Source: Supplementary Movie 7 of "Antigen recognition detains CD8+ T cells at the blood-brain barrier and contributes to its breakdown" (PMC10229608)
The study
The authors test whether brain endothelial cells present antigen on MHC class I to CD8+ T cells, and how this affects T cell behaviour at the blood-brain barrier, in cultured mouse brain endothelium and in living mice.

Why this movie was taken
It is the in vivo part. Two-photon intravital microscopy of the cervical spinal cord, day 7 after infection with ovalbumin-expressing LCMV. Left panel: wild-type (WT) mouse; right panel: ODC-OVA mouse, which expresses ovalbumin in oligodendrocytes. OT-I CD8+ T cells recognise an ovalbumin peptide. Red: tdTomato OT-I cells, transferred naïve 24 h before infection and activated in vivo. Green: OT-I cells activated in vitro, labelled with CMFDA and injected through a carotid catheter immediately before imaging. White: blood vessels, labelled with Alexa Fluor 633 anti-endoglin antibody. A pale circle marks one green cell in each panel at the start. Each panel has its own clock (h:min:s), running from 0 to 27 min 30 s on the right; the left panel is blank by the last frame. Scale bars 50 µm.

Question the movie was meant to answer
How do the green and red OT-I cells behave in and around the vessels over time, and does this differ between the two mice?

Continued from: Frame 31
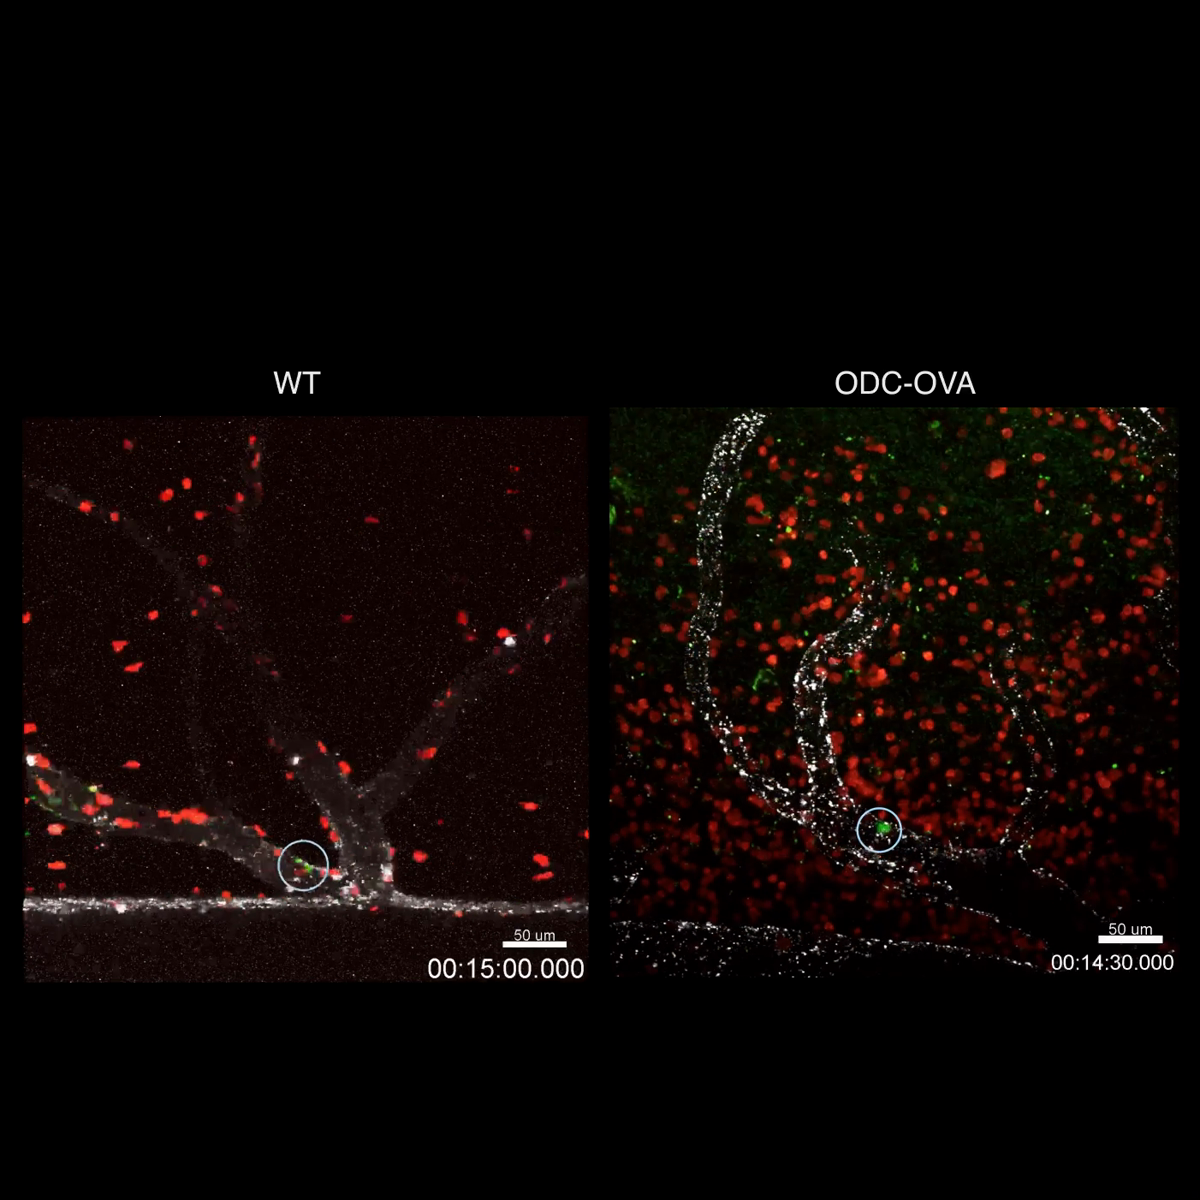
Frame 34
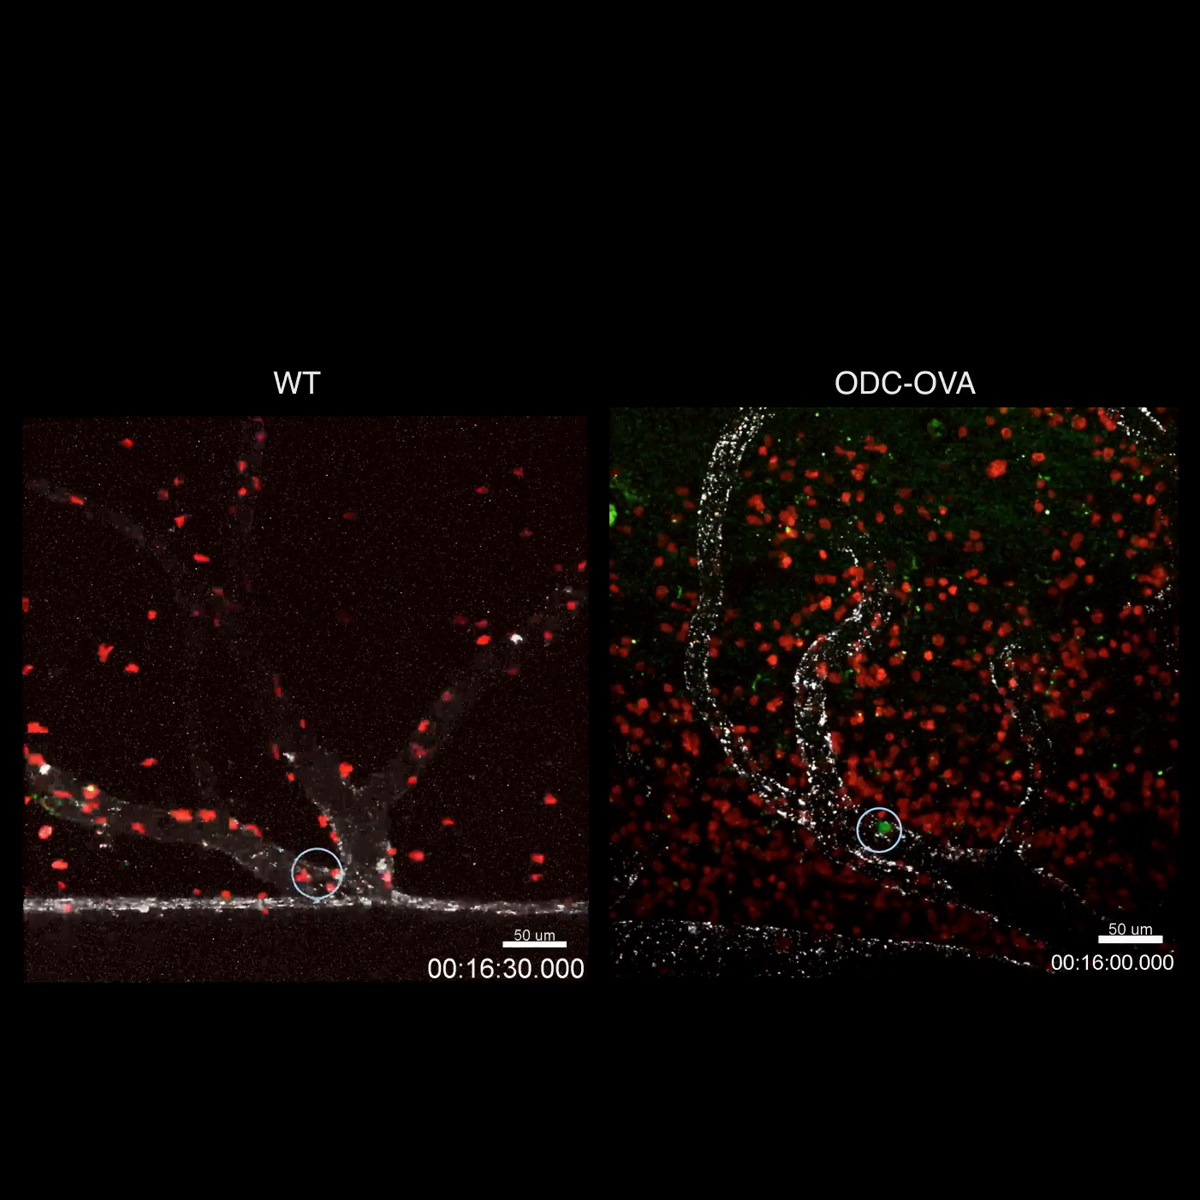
The WT CMFDA cell again recovers from its thin, dim phase, so that was not completed diapedesis. It becomes compact and bright by 15 min 30 s and advances about 8 µm toward the vessel junction by 16 min, between two tdTomato cells. It is already dimming at 16 min, and its signal nearly vanishes at 16 min 30 s, while both neighbours remain visible. Fading over two frames with little displacement fits a change of depth, masking by a neighbour or the start of crossing somewhat better than sudden detachment into the blood, but none is excluded.

Upstream, the crowded file of tdTomato cells opens into separate cells, so the queue I suggested was transient. An endoglin-bright body at the far end of this venule moves about 13 µm the same way and may be another crawling leukocyte. Outside the venules, a tdTomato cell becomes irregular, as if extending protrusions, and shifts about 10 µm while its neighbour scarcely moves, again supporting active migration in the tissue.

In ODC-OVA, the CMFDA cell stays compact at its junction through 16 min amid largely stationary tissue tdTomato cells. A tdTomato cell on the vessel upstream creeps on by under 10 µm, and another reaches the lower part of a narrow side vessel. Prolonged arrest of the CMFDA cell continues without visible crossing, and antigen recognition remains a likely but untested cause.

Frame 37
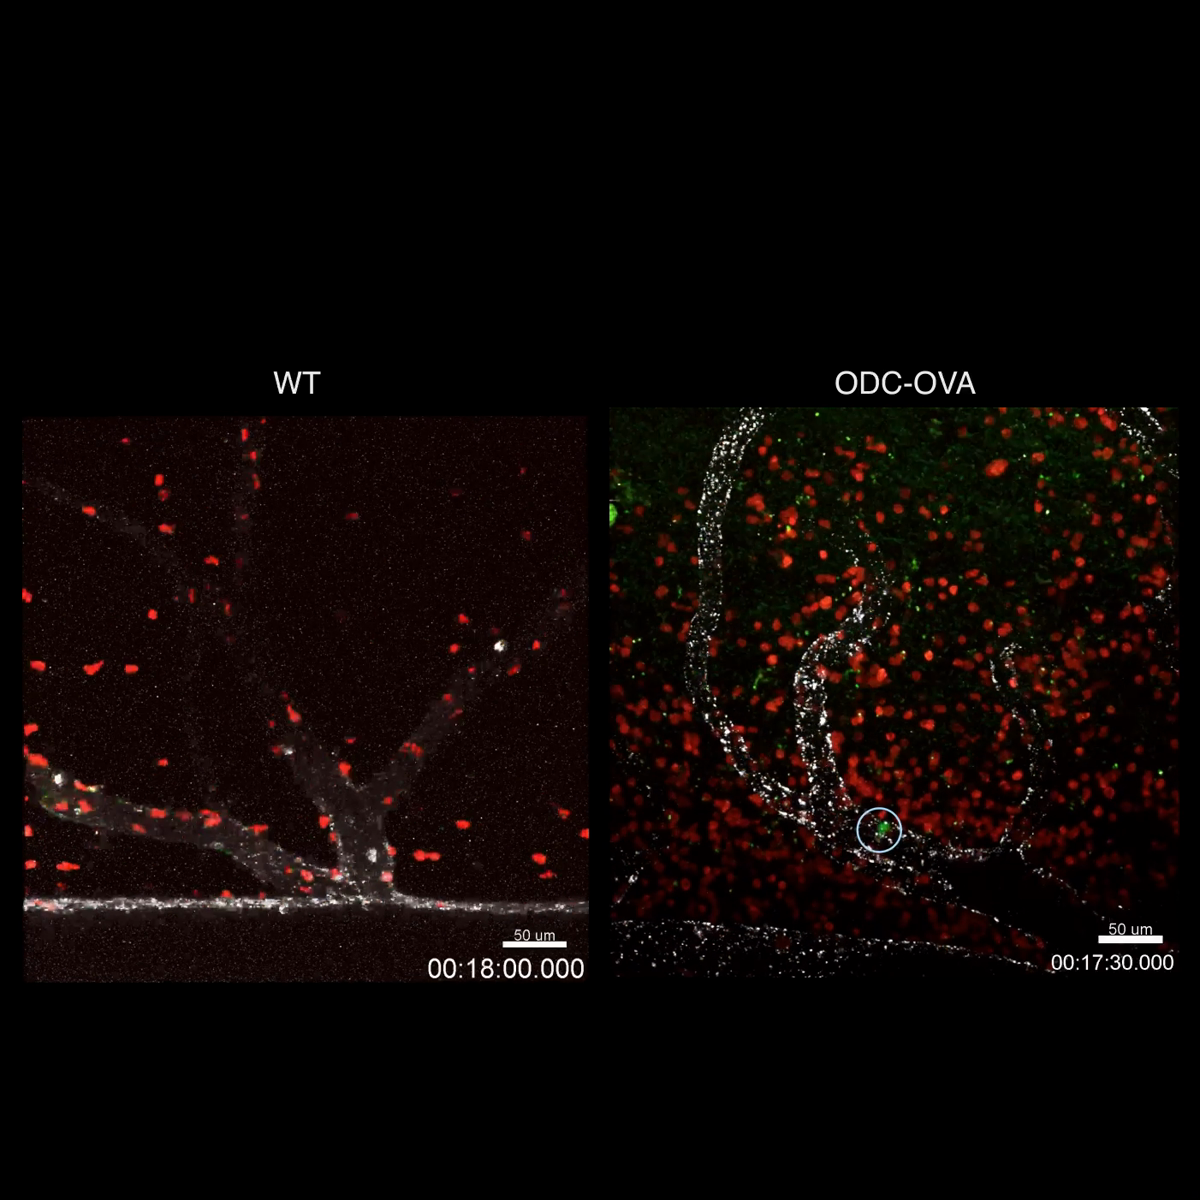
The WT vessel has held its CMFDA cell only temporarily. The signal that nearly vanished at 16 min 30 s has not recognisably returned by 18 min, and its marker circle is gone, although two tdTomato cells still occupy that patch of wall. Earlier dim phases reversed, so this longer loss fits release into the blood or crawling out of the imaged depth. Diapedesis could also explain it, but no passage through the wall is visible. The nearby tdTomato cell shifts roughly 14 µm toward the junction and then largely back, and cells upstream merge and separate again, so this segment still supports reversible crawling. It does not do so for every cell: a pair of tdTomato cells on the branch wall just past the junction keeps its place. Outside the venules, the irregular tdTomato cell pulls in, shifts about 13 µm, then elongates while its neighbour stays put.

In ODC-OVA, the CMFDA cell keeps its junction through 17 min 30 s but becomes slightly smaller, probably from remodelling or a small depth change. Its arrest has now outlasted the visible WT track. A tdTomato cell meanwhile crawls about 15 µm down a narrow side vessel, so antigen-driven retention, if it acts here, does not hold every OT-I cell on these vessels.

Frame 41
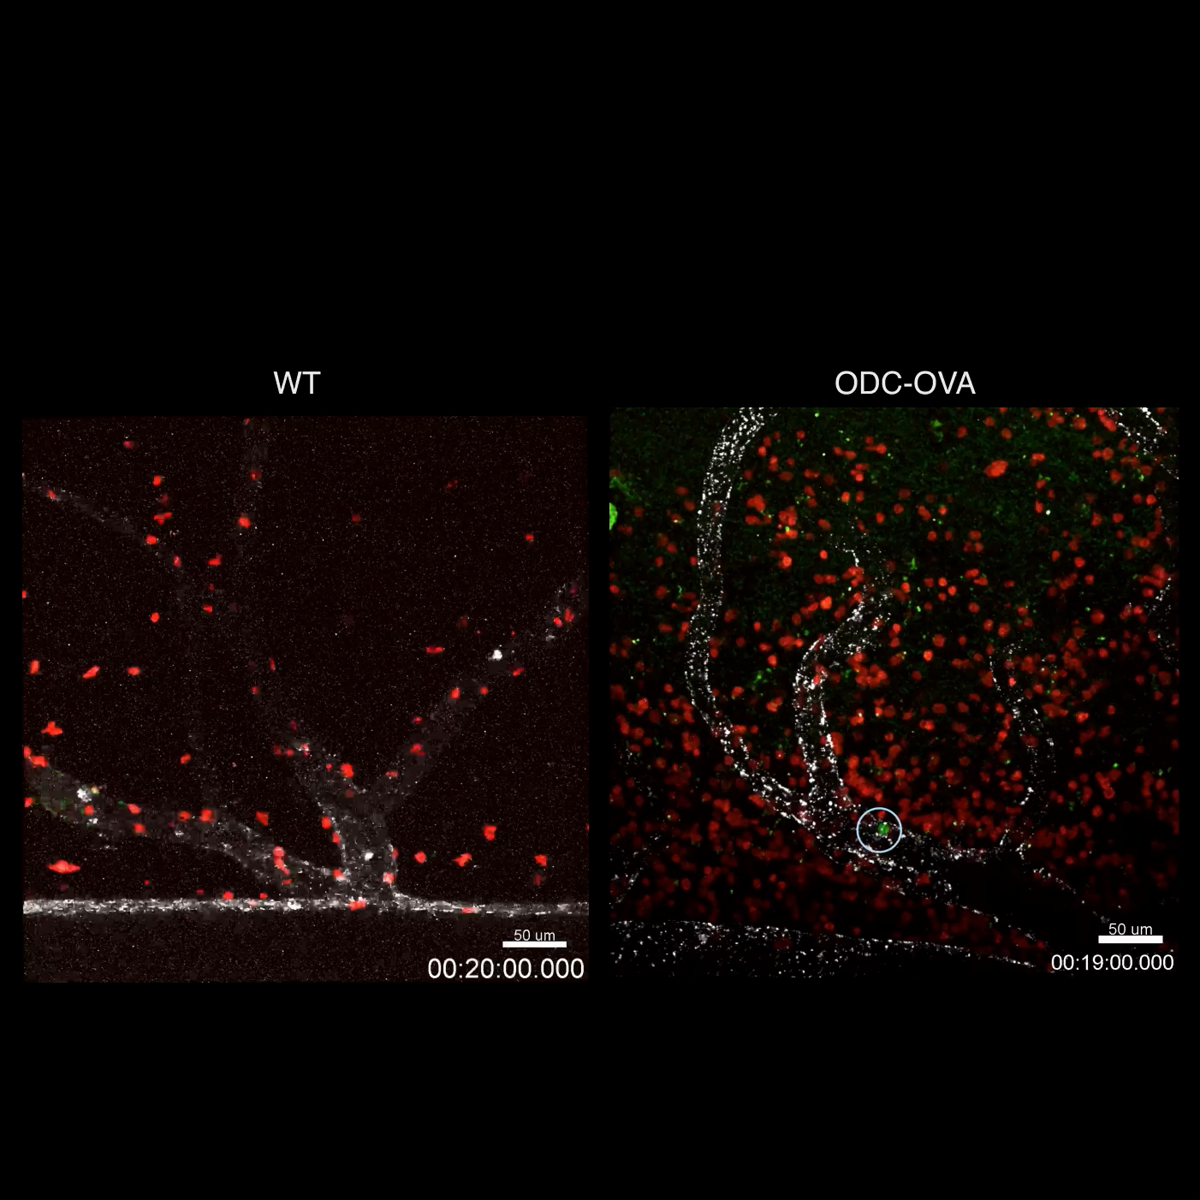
The WT venule still supports crawling in both directions after losing its CMFDA cell, which has not recognisably returned by 20 min. That 3.5 min absence makes another brief dim phase unlikely, though detachment, crossing and leaving the imaged depth remain open. tdTomato cells mid-venule mostly pause, while two close together near the venule's mouth shift about 15–18 µm away from the junction. Upstream, the bright endoglin-labelled body moves steadily about 24 µm toward the junction while nearby tissue cells scarcely shift. This suggests a crawling leukocyte that carries the antibody, perhaps a monocyte or macrophage, rather than fixed vessel wall. In the tissue, one tdTomato cell closes on another until the two look like a single elongated body, probably contact or overlap.

In ODC-OVA, the CMFDA cell keeps its junction through 19 min, still slightly small, amid largely unchanged tissue tdTomato cells. In the narrow side vessel a tdTomato cell crawls on by about 15–20 µm, while the one on the larger vessel upstream, which had travelled far along its wall, now stops. A crawling cell can thus also come to rest on this endothelium. Sustained adhesion fits, with antigen as a likely but untested cause.

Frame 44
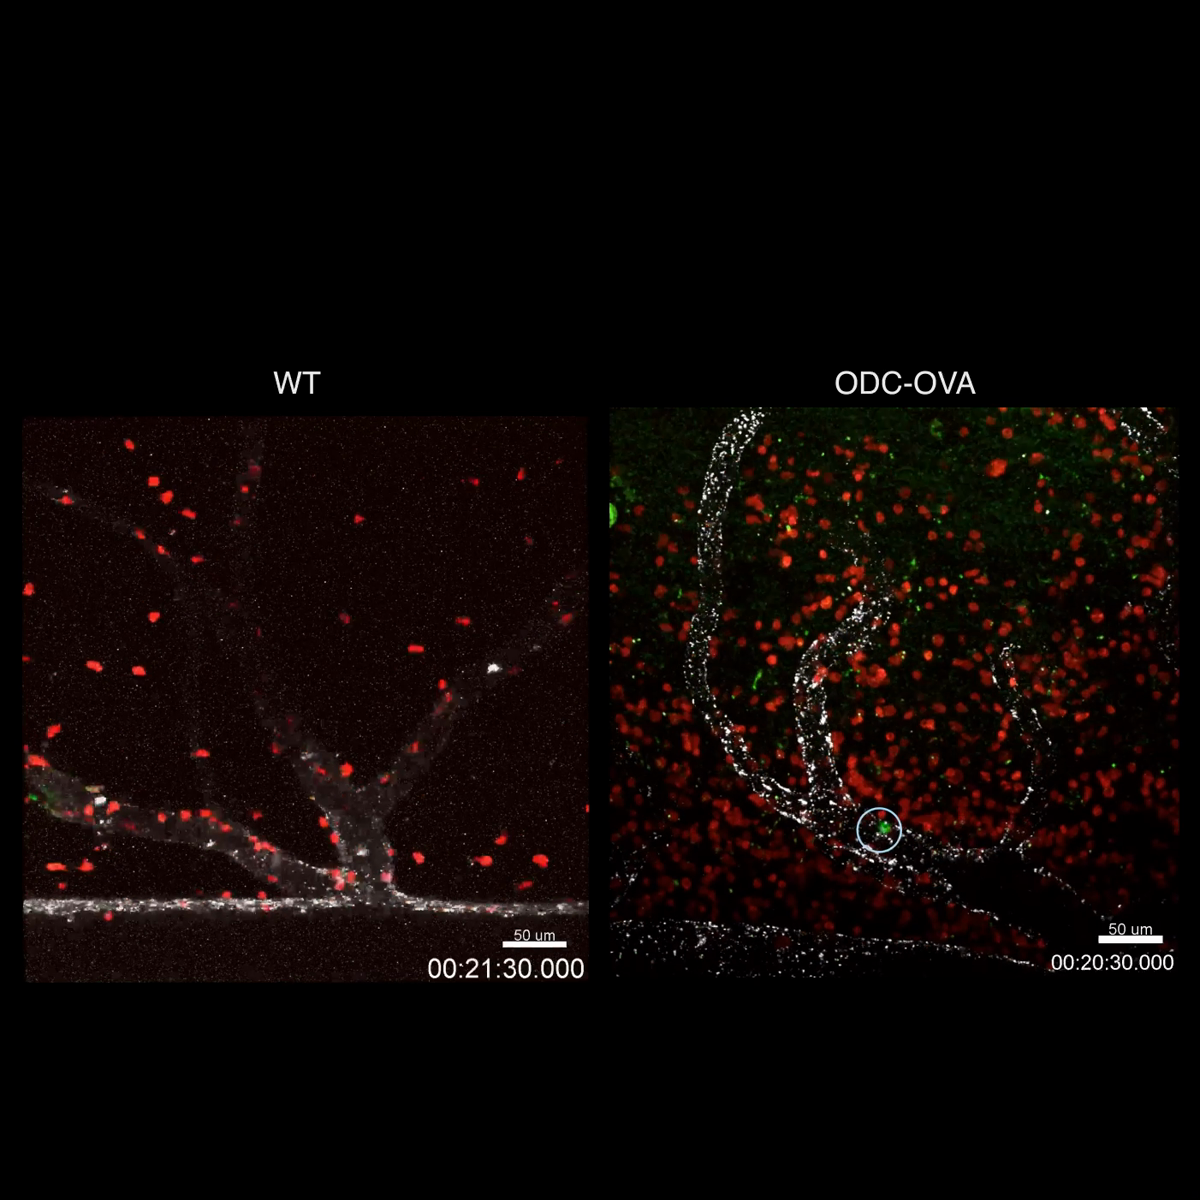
The WT venule keeps many of its OT-I cells loosely attached, and they continue crawling in both directions. One tdTomato cell climbs about 15–20 µm from the large draining vessel to the junction, joining others there, while the pair at the venule's mouth retreats another 18 µm upstream. Mid-venule, a tight group opens into a file of separate cells. The endoglin-bright body advances another 13 µm past a fixed spot at the venule's edge, and a smaller bright body beside it creeps about 6 µm the same way, supporting mobile, antibody-bearing leukocytes. In the tissue, the elongated tdTomato body stretches and then resolves into two cells. Since two had merged earlier, brief contact or overlap fits better than division.

The lost CMFDA cell has not recognisably returned after 5 min. A compact CMFDA-channel spot near the venule's far upstream end lies where similar signal has brightened and faded before, so it is more likely a stationary source moving through focus than a newly arrived cell.

In ODC-OVA, the CMFDA cell holds its junction through 20 min 30 s amid largely unchanged tissue tdTomato cells, extending the arrest, while a tdTomato cell in the narrow side vessel crawls on by about 15 µm.

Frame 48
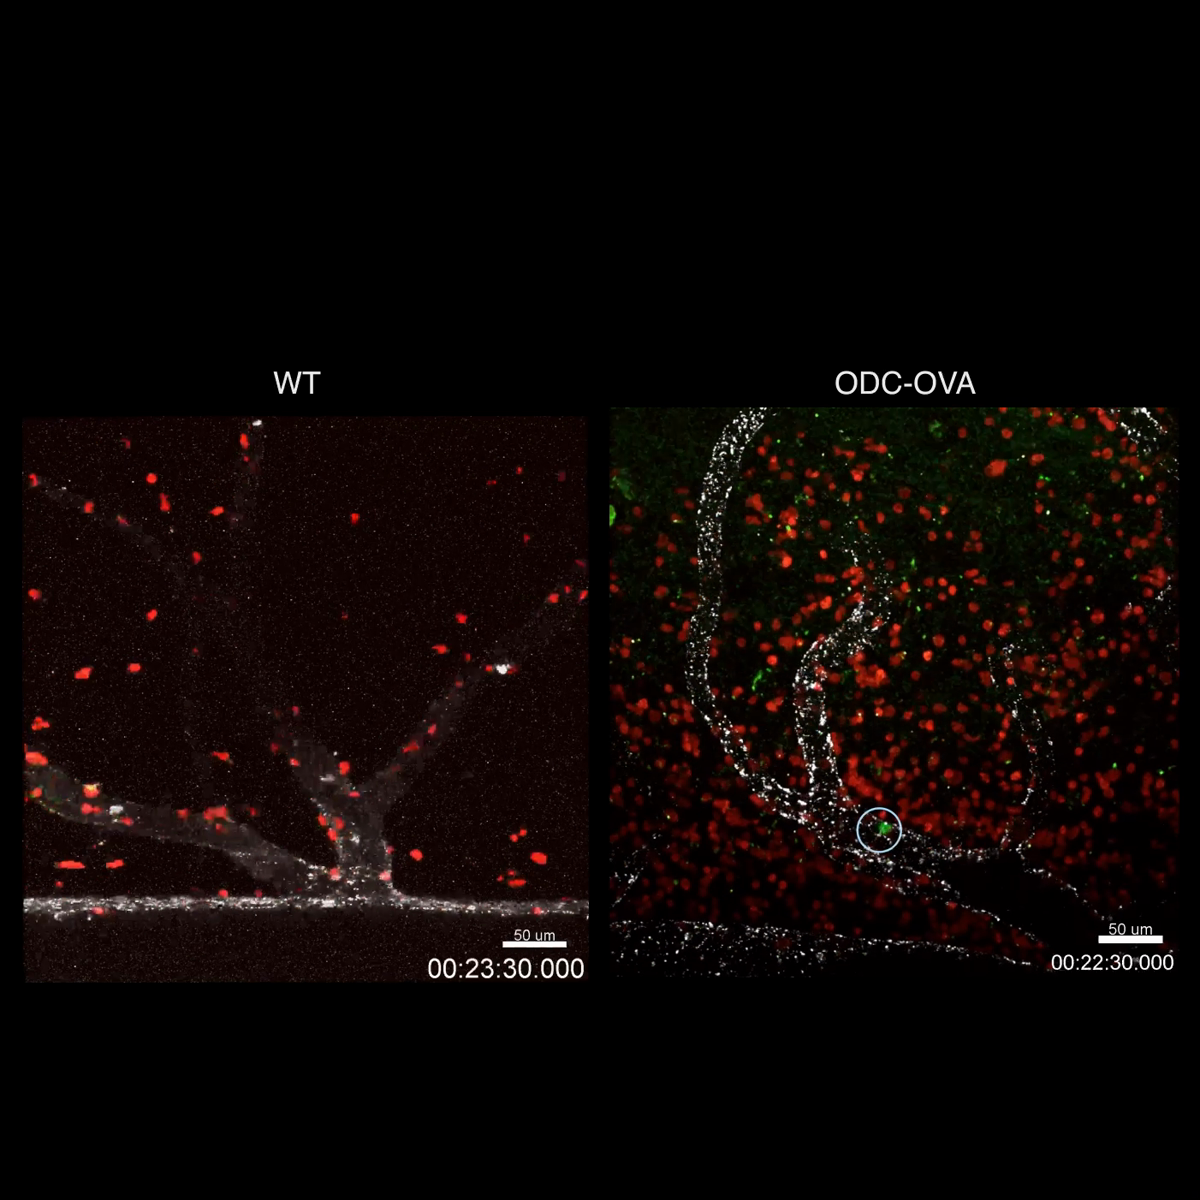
The WT endothelium is still remixing its OT-I cells, and the venule's mouth empties as cells crawl away from it. The tdTomato pair that had been retreating moves roughly 25–30 µm farther upstream, mostly between 22 min and 22 min 30 s, and is absorbed into the mid-venule file, which tightens into a cluster. At the junction the group loosens, and at least one cell probably climbs the branch. Earlier clusters dispersed, so this one need not mark a lasting trap.

The endoglin-bright body creeps another 13 µm or so, and the smaller one beside it moves about half as far before the two can no longer be told apart. In the tissue, two tdTomato cells below the venule advance about 13 and 22 µm in one direction while another above shifts the opposite way, ruling out simple drift.

The compact upstream CMFDA-channel spot fades into diffuse speckle again, as it has before.

In ODC-OVA, the CMFDA cell holds its junction through 22 min 30 s without visible crossing. Tissue tdTomato cells stay largely in place, but a tdTomato cell in the narrow side vessel crawls about 20 µm and the one on the larger vessel creeps about 6 µm.

